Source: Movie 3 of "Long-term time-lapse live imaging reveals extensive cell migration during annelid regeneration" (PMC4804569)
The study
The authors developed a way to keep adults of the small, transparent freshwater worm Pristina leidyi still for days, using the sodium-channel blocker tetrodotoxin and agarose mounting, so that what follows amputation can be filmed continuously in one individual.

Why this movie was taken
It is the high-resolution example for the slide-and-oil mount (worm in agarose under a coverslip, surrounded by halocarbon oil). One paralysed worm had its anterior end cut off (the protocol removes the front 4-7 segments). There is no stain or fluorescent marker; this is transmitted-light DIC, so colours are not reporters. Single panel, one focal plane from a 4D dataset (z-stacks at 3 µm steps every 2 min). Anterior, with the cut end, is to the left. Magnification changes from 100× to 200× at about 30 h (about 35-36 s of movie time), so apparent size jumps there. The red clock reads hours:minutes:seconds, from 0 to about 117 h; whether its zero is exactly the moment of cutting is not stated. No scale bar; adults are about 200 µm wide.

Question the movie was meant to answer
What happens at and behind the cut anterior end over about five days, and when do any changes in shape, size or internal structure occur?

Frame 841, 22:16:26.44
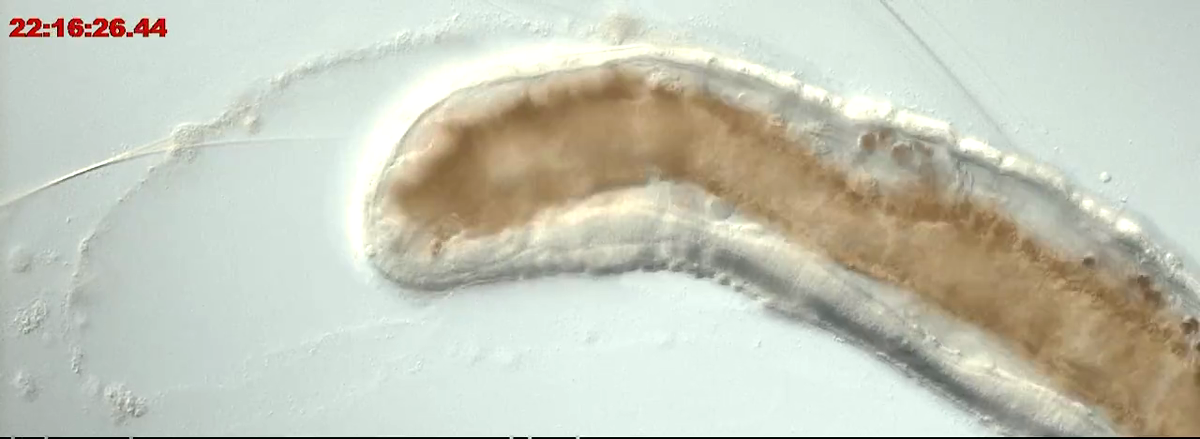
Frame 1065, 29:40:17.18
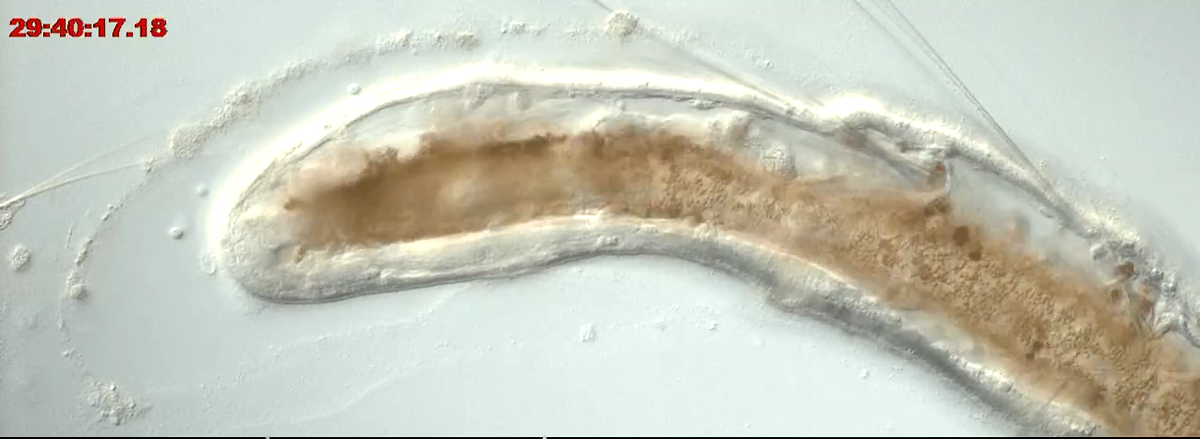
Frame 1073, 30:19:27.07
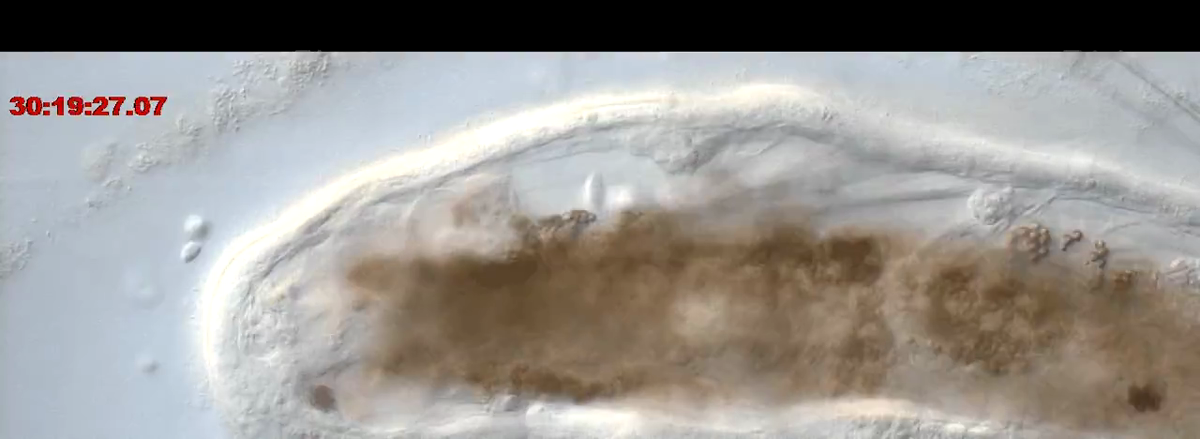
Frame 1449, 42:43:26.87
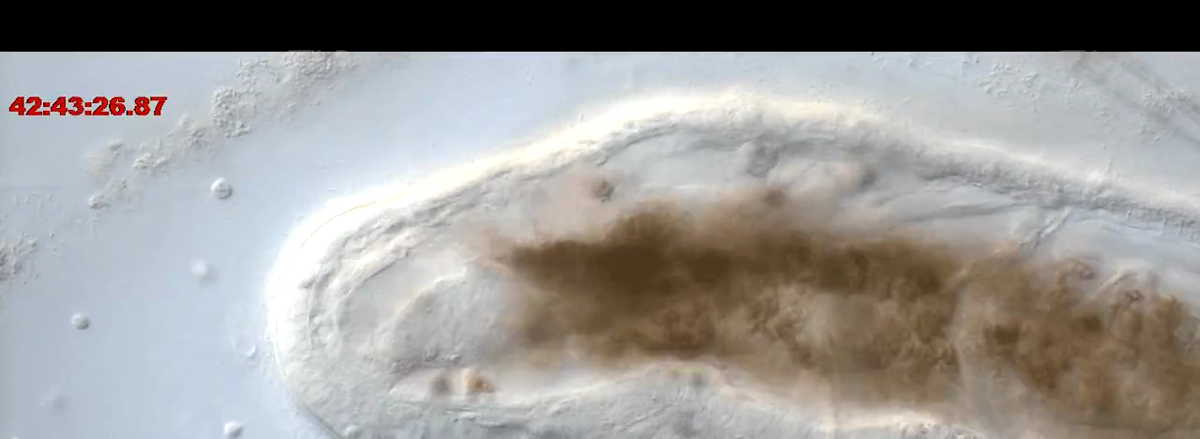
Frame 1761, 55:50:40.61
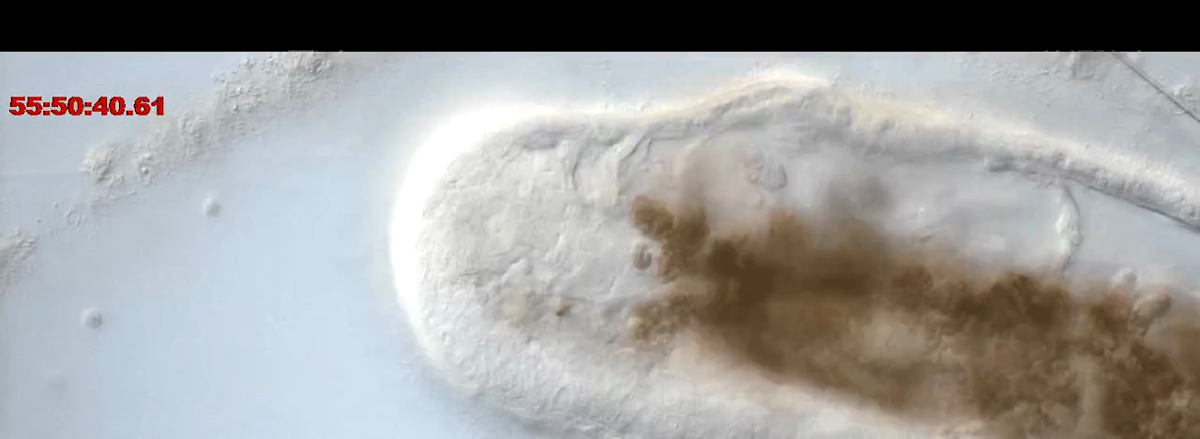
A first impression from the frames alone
Pale head tissue first expands at the expense of pigmented gut, with little net lengthening of the front. Seen: in frames 1102, 1449, 1602 and 1702 a pale seam, probably a septum or gut constriction, can be followed across the gut. By rough contact-sheet estimate, the cap-to-seam distance stays within about a tenth of its starting value from 31 to 54 h in comparable postures (37:55 is more stretched). Over the same period the pigmented gut between its front and the seam shortens by roughly a fifth, and the pale zone lengthens by about as much. Inference: this phase looks more like old gut retreating or losing its probable chloragogen coat than like outgrowth of a blastema. Clear lobe lengthening comes later. Established: P. leidyi regrows at most four head segments and remodels old ones when more are lost. The notes describe gut recession but never measure it against an internal landmark, so a conversion phase followed by an outgrowth phase would be a new reading.

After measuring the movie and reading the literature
Worm's gut withdraws before its new head lengthens
In 2 of 2 filmed worms regrowing a head, most of the clear tissue that first appears at the front occupies space left by brown gut drawing back, while the distance from the tip to a fixed mark on the old body hardly changes; clear forward growth follows later.

After this worm lost its front end, a clear zone appeared between the healed tip and the brown gut. The first reader proposed that this zone at first grows at the gut's expense, with the front barely lengthening. The observation holds; the tissue source cannot be tested here, because there is no lineage, proliferation or gut label.

The pale seam used as reference is a septum meeting the gut, followed without a break from 30 to about 79 h. Between 31 and 56 h tip-to-seam distance rose from 719 to 750 pixels, while the clear zone doubled from 138 to 276 and the pigmented gut ahead of the seam shortened from 577 to 470. About three quarters of the new clear length is gut retreat. It begins only at about 38 h; before that the gut did not shorten. From 56 to 75 h the gut segment stays near 475 pixels and the front gains nearly 100.

Constant length could hide a shrinking stump balanced by a growing blastema. One dark ventral cell at the gut front at 30 h stayed about 580 pixels from the seam, while the gut front moved 108 pixels behind it and the tip about 38 ahead. If that cell is stationary, which is inferred, the old tissue kept its length, the gut withdrew, and modest outgrowth was under way.

A second worm repeats the first phase, making 2 of 2: against a chaeta the tip stays put (180 to 170 pixels) from 29 to 56 h while the gut front closes on it from 124 to 75. It does not repeat the clean second phase: its gut retreats again after 75 h. Its chaeta spacing also shortens by about 8%, which favours some shrinkage.

The mechanism is open. An internal pale patch moves toward the seam, hinting at compaction; corrected pigment measurements hint at loss; the control drifted too much to decide.

The source paper shows the recession in Fig. 3c without describing it and reports rapid regenerate growth from about 30 h. Its amputation arrowhead moves back relative to both cell and seam between 30 and 46 h. Either it follows the clear/brown boundary, so early 'growth' includes gut leaving, or the cell moved and the stump shortened. Fig. 1c was not viewed.

Gut remodelling beside the wound is already reported for Pristina and morphallaxis for P. leidyi. Only the landmark-based timing, in two worms, is new.

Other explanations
1. Old stump shortens while a blastema grows equally, so tip-seam is constant by coincidence: about 25%. For: the source's Fig. 3c arrowhead lies far back by 46 h, beside the new gut front; internal gut marks close up; Movie 1 chaeta spacing falls about 8%, noisily. Against: cell-seam 584 to 580 px, and a second worm would need the same coincidence. A ventral cell carried forward at the compensating rate would mimic constancy; not excluded.
2. Ordinary gut contraction or emptying during paralysis and starvation: about 10%. For: TTX leaves gut peristalsis working; there is no uncut control movie with raw images of the gut. Against: one-way over many hours, in 2 of 2 worms, with foregut later in that space.
3. Artefact of focus, threshold, posture or zoom: below 5%. Holds at three thresholds and in relaxed frames; the main drop at 38-45 h follows the 30 h zoom and precedes the refocus.
4. Purely additive outgrowth ahead of an intact, stationary gut: below 5%; predicts tip-seam +138 px, observed +31.

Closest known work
Nearest: PMC8392629 (opened, review). In Pristina spp. the intestine of the two or three old segments next to the wound transforms into a stomach-like structure during anterior regeneration. Same process and genus; what is left as new is only the timing and length measurement against fixed landmarks, in two worms.
PMC5051023 (opened): P. leidyi regrows at most four head segments and remodels old ones by morphallaxis; subject is gonads.
PMC3353931 (opened): Enchytraeus combines epimorphic head regrowth with morphallactic change of old segments.
PMC11014941 (opened): adult gut regions of P. leidyi; passages read give no regeneration time course.
Zattara and Bely 2011, cited by PMC8392629, was not available and may describe the recession in stills.

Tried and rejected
Seam as moving contraction: rejected. Threshold and posture artefact: rejected. Pigment mass as a test of compaction versus depigmentation: first looked like compaction (-7%), but the behind-seam control drifted 24%, so not used. The pale patch is reliable only before the refocus near 1543. Movie 1 second-chaeta peaks jump between two ridges: a rough check only. A clean two-phase split in both worms: rejected, since Movie 1 gut retreats again after 75 h. No search hit measured gut recession in Pristina.

